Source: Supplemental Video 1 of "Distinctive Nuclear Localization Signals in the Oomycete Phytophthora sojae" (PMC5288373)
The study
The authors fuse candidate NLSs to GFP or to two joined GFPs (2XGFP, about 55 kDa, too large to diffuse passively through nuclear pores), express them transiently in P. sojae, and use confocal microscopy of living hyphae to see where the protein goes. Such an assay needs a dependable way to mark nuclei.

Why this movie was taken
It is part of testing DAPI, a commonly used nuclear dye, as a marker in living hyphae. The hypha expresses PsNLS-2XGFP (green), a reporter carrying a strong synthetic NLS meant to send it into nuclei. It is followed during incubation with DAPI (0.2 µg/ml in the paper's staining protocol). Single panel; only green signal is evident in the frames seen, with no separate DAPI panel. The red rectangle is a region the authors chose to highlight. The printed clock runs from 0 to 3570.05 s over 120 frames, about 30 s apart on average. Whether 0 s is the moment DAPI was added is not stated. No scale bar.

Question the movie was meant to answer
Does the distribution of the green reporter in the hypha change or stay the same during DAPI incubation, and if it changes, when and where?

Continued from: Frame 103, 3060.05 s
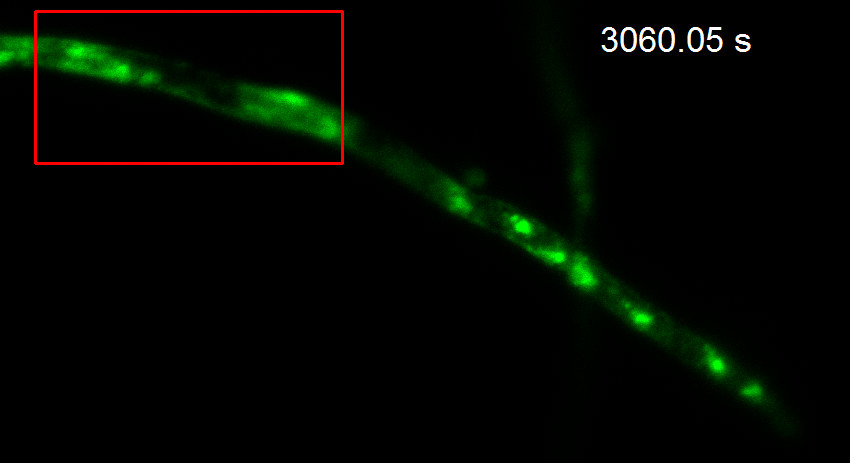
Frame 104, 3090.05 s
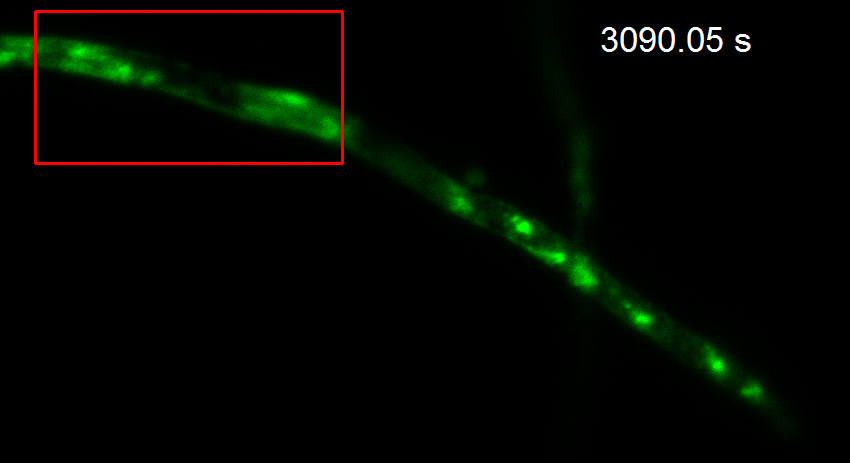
The hypha remains stalled, and PsNLS-2XGFP keeps the same distribution over these 30 seconds. Nuclei from mid-hypha to the tip hold their places, shapes and compact signal, so those envelopes are probably still retaining the reporter. The rear nuclei of the highlighted region at most continue their slight tipward creep, with no return of stop-start motor traffic.

The rear nuclei and the broad body look dimmer, but so does the rest of the field: the highlighted region loses about a tenth of its brightness, the compact nuclei dim along with it, and even the crossing hypha dims. Nuclear contrast within the highlighted region does not change. A dip shared by two separate hyphae at once is an imaging fluctuation, not escape of reporter. The dark, probably vacuolar space between the two groups does not fill in. If retention or import is partly lost here, the loss remains local, and its cause, including DAPI, is unresolved.

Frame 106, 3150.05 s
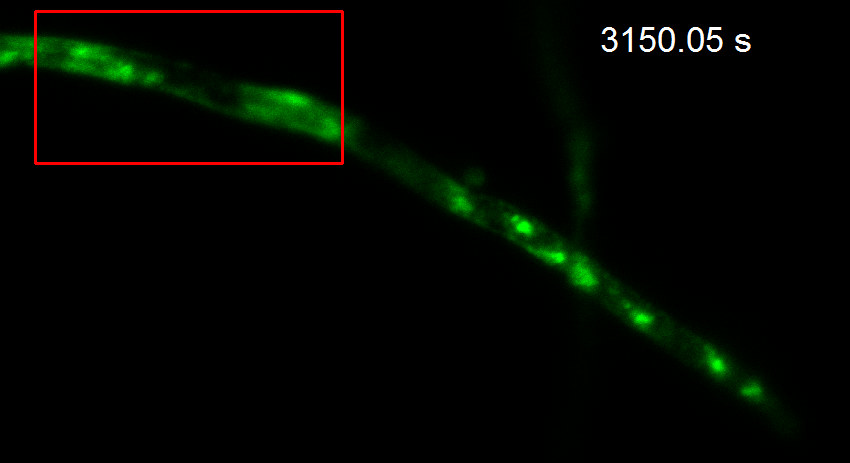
The hypha stays stalled over this minute, and the distribution of PsNLS-2XGFP does not measurably change. From mid-hypha to the tip, nuclei keep their positions, shapes and compact signal, down to the small spots beside them. At the rear of the highlighted region, nuclei at most continue their slight tipward creep.

The rear nuclei and the broad body grow no dimmer relative to the diffuse signal around them, and the probable vacuolar space between them stays dark, so no new escape of reporter is seen.

This steadiness argues for largely intact envelopes in the compact nuclei, but does not prove that import is still running: 2XGFP is too large to leak out readily, so a nucleus could stop importing and still look filled for some time. Any partial loss in the highlighted region remains local and does not advance within this minute, with DAPI's part in it untested.

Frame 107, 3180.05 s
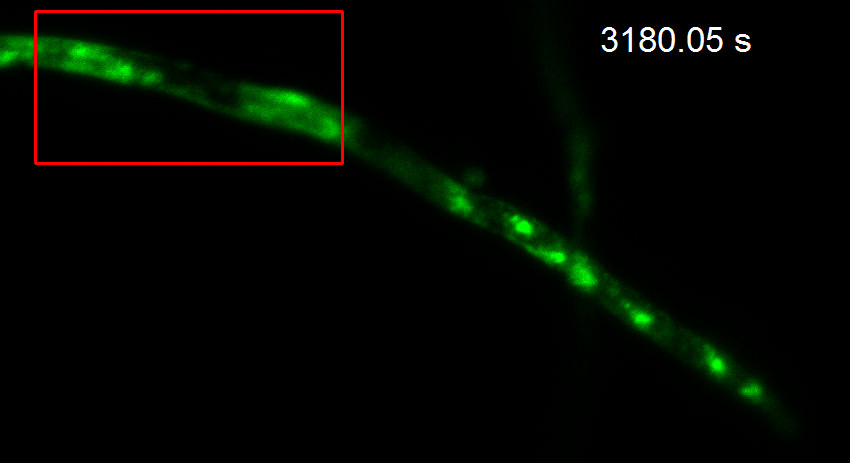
The hypha stays stalled, and PsNLS-2XGFP does not measurably redistribute over these 30 seconds. Nuclei from mid-hypha to the tip hold their positions and compact signal. In the highlighted region, the rear nuclei and the broad body keep their shapes; they brighten by about a tenth, but so does the rest of the field, so this is the imaging dip ending rather than new reporter. The probable vacuolar space between them stays dark, with only a thin strip of cytoplasm beside it.

This stillness bears on where the diffuse reporter lies. A soluble protein of this size would normally spread several micrometres through cytoplasm within seconds, yet the diffuse signal still falls off steeply at both ends of the broad body. Nuclear envelopes in crowded or out-of-focus nuclei could confine it, but so could the dark spaces at both ends, because vacuoles would exclude cytoplasm and leave only narrow strands for exchange. The steep ends therefore do not decide between nuclear and cytoplasmic reporter, and neither possibility identifies a DAPI effect.

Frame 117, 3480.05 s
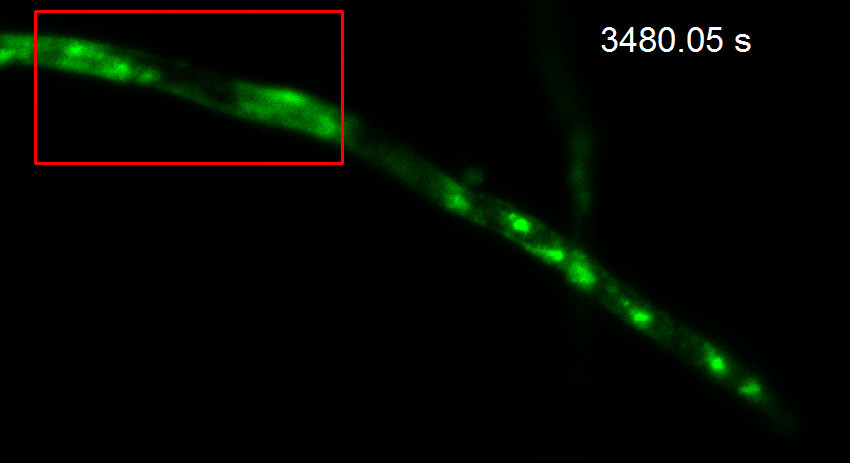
The hypha remains stalled, but its slow creep turns around: over these five minutes its contents edge away from the tip, where the rear nuclei had been inching tipward. The shift is a small fraction of a nuclear length. It includes the rear nuclei, the broad body and the mid-hypha nuclei, and becomes almost undetectable near the tip, while the crossing hypha holds position. Order and shapes persist, so a passive response to small, fluctuating pressure differences still fits best. Because the broad body moves with its neighbours, my idea that it is anchored or wedged there looks weaker still.

PsNLS-2XGFP changes little. Compact nuclei around the crossing keep their bright contents and adjacent spots. In the highlighted region, diffuse signal in the broad body rises by only about five percent, its nuclear contrast slips slightly further, and the probable vacuolar space stays dark. At 58 minutes, reporter is still concentrated in nuclei from the crossing tipward, but in the highlighted region diffuse signal hides nuclear outlines, so nuclear and cytoplasmic reporter cannot be separated there. Ongoing import and any DAPI effect remain untested.

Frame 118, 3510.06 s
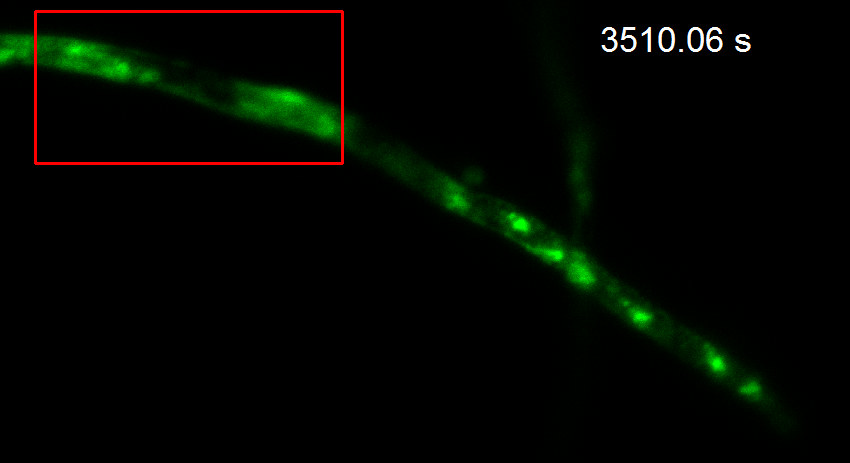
The hypha stays stalled, and PsNLS-2XGFP does not measurably redistribute over these 30 seconds. Nuclei keep their order and positions, and the rearward creep is too small to detect at this interval. The whole field dims by up to a tenth at once, including the crossing hypha, so that is another imaging fluctuation rather than reporter loss.

One nucleus just behind the crossing still carries a drawn-out tail pointing away from the tip. Early in the movie such tails formed and shortened within a minute or so. A tail that persists while the nucleus goes nowhere suggests that the shape is now held passively, probably by stiffened cytoplasm or by squeezing between a vacuole and the wall, rather than by motors pulling.

In the highlighted region, the diffuse signal holds steady relative to the nuclei over this half minute. Whatever loss of retention or import it reflects is therefore not advancing visibly now, and DAPI's part in it remains untested.

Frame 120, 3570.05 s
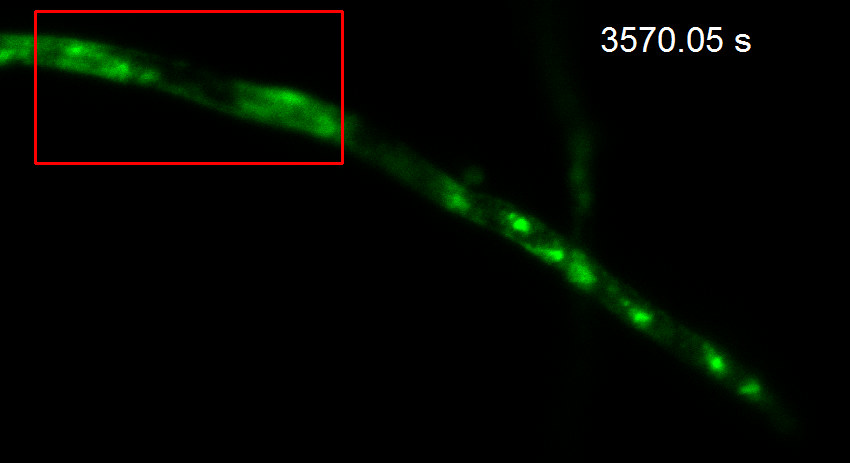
The hypha ends the hour still stalled: over this last minute nuclei keep their order, places and shapes, including the tailed one behind the crossing, and PsNLS-2XGFP does not measurably redistribute.

Across the whole movie, however, the distribution has changed locally. The highlighted region began with four sharply bounded nuclei and ends with broad, diffuse signal in which nuclear outlines are hard to trace. The change came in three steps: nuclear contrast fell from about nine minutes onward as the cytoplasm brightened, the broad diffuse body and the dark spaces appeared during the surge at 18.5 to 20 minutes, and the diffuse signal then brightened by roughly half between 27 and 58 minutes while nuclear peaks did not. Nuclei around the crossing and toward the tip remain compact and bright amid faint, mottled cytoplasm.

Partial loss of nuclear retention or import fits the highlighted region best, though the surge also moved and crowded nuclei there. Because total signal there rises, new reporter, inflow or a focus change may add to any leakage. Without a dye-free control, DAPI, illumination and general stress remain possible causes of both the stall and the local change.

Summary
This *P. sojae* hypha is a coenocyte whose nuclei share one cytoplasm. Known importin-driven transport should load PsNLS-2XGFP into them, and an intact envelope should retain it. Until about 500 s the reporter sits in sharply bounded nuclei, about five to seven times brighter than the cytoplasm. Nuclei stretch, grow tails, overlap and separate, moving in both directions at unequal speeds, probably pulled by cytoskeletal motors. From about 540 to 1080 s this traffic continues, but in the highlighted region the cytoplasm brightens while nuclei do not, so contrast falls to about three- to fourfold. At about 1080 s nuclear streams converge. From 1110 to 1170 s a nearly hypha-wide tipward surge follows, suggesting cytoplasmic flow plus local resistance; dark, probably vacuolar spaces open and the highlighted region fills with broad diffuse reporter. By about 1320 s the movement has ended and independent traffic does not return. Until 3570 s the contents only creep in either direction, while the diffuse signal slowly brightens. The tip does not extend and, if anything, draws back slightly. Energy loss, altered turgor or cytoskeletal failure could explain the stall.

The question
Yes, the distribution changes, but unevenly. In the highlighted region, the share of visible reporter lying in nuclei falls from about half before 600 s to about a third at 1080 s, while toward the tip it stays near half. The diffuse body with poorly defined nuclei appears between 1110 and 1170 s. From 1620 to 3480 s its signal rises by about half with nuclear peaks flat, so outlines keep fading. Nuclei around the crossing and toward the tip stay compact to the end. Brief dimming at 1680–1740, 3090–3150 and 3510–3570 s affects the whole field and is not redistribution. Partial relocation into the cytoplasm, through leakage or failing import, is the likeliest reading; crowding, focus and new synthesis add uncertainty, since total signal there rises. The movie answers whether, when and where the pattern changes. Without a DNA or envelope marker, true leakage is unproven, and without a dye-free control, DAPI is not shown to be its cause.

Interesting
1. Neighbouring nuclei move oppositely and independently before 1080 s. Individual nuclei may recruit their own motors. I am confident of the movement and moderately confident of motor pulling: in *P. palmivora*, disrupting microtubules reduces such independent, stretched nuclei (PMC6775453). Microtubule labelling and depolymerisation would test it here.

2. Nuclear contrast falls in the highlighted region several minutes before the surge, the dark spaces and the stall. Failing import or retention could therefore be an early sign of stress rather than a result of the stall, or both could follow one cause, such as an energy or turgor crisis. The order is fairly clear, the cause speculative, and a slow focus change could mimic the early step. Vacuole, ATP or calcium reporters, z-stacks, and separate dye-free and illumination controls would help.

3. In one shared cytoplasm, nuclei in the highlighted region lose clear outlines while those toward the tip stay compact. Nuclei may differ in envelope integrity or import, or vacuoles may partition the cytoplasm. I am confident of the regional contrast, but not of its mechanism. An envelope or histone marker and photobleaching of nuclei and cytoplasm would separate leakage, failed import, aggregation and restricted mixing.

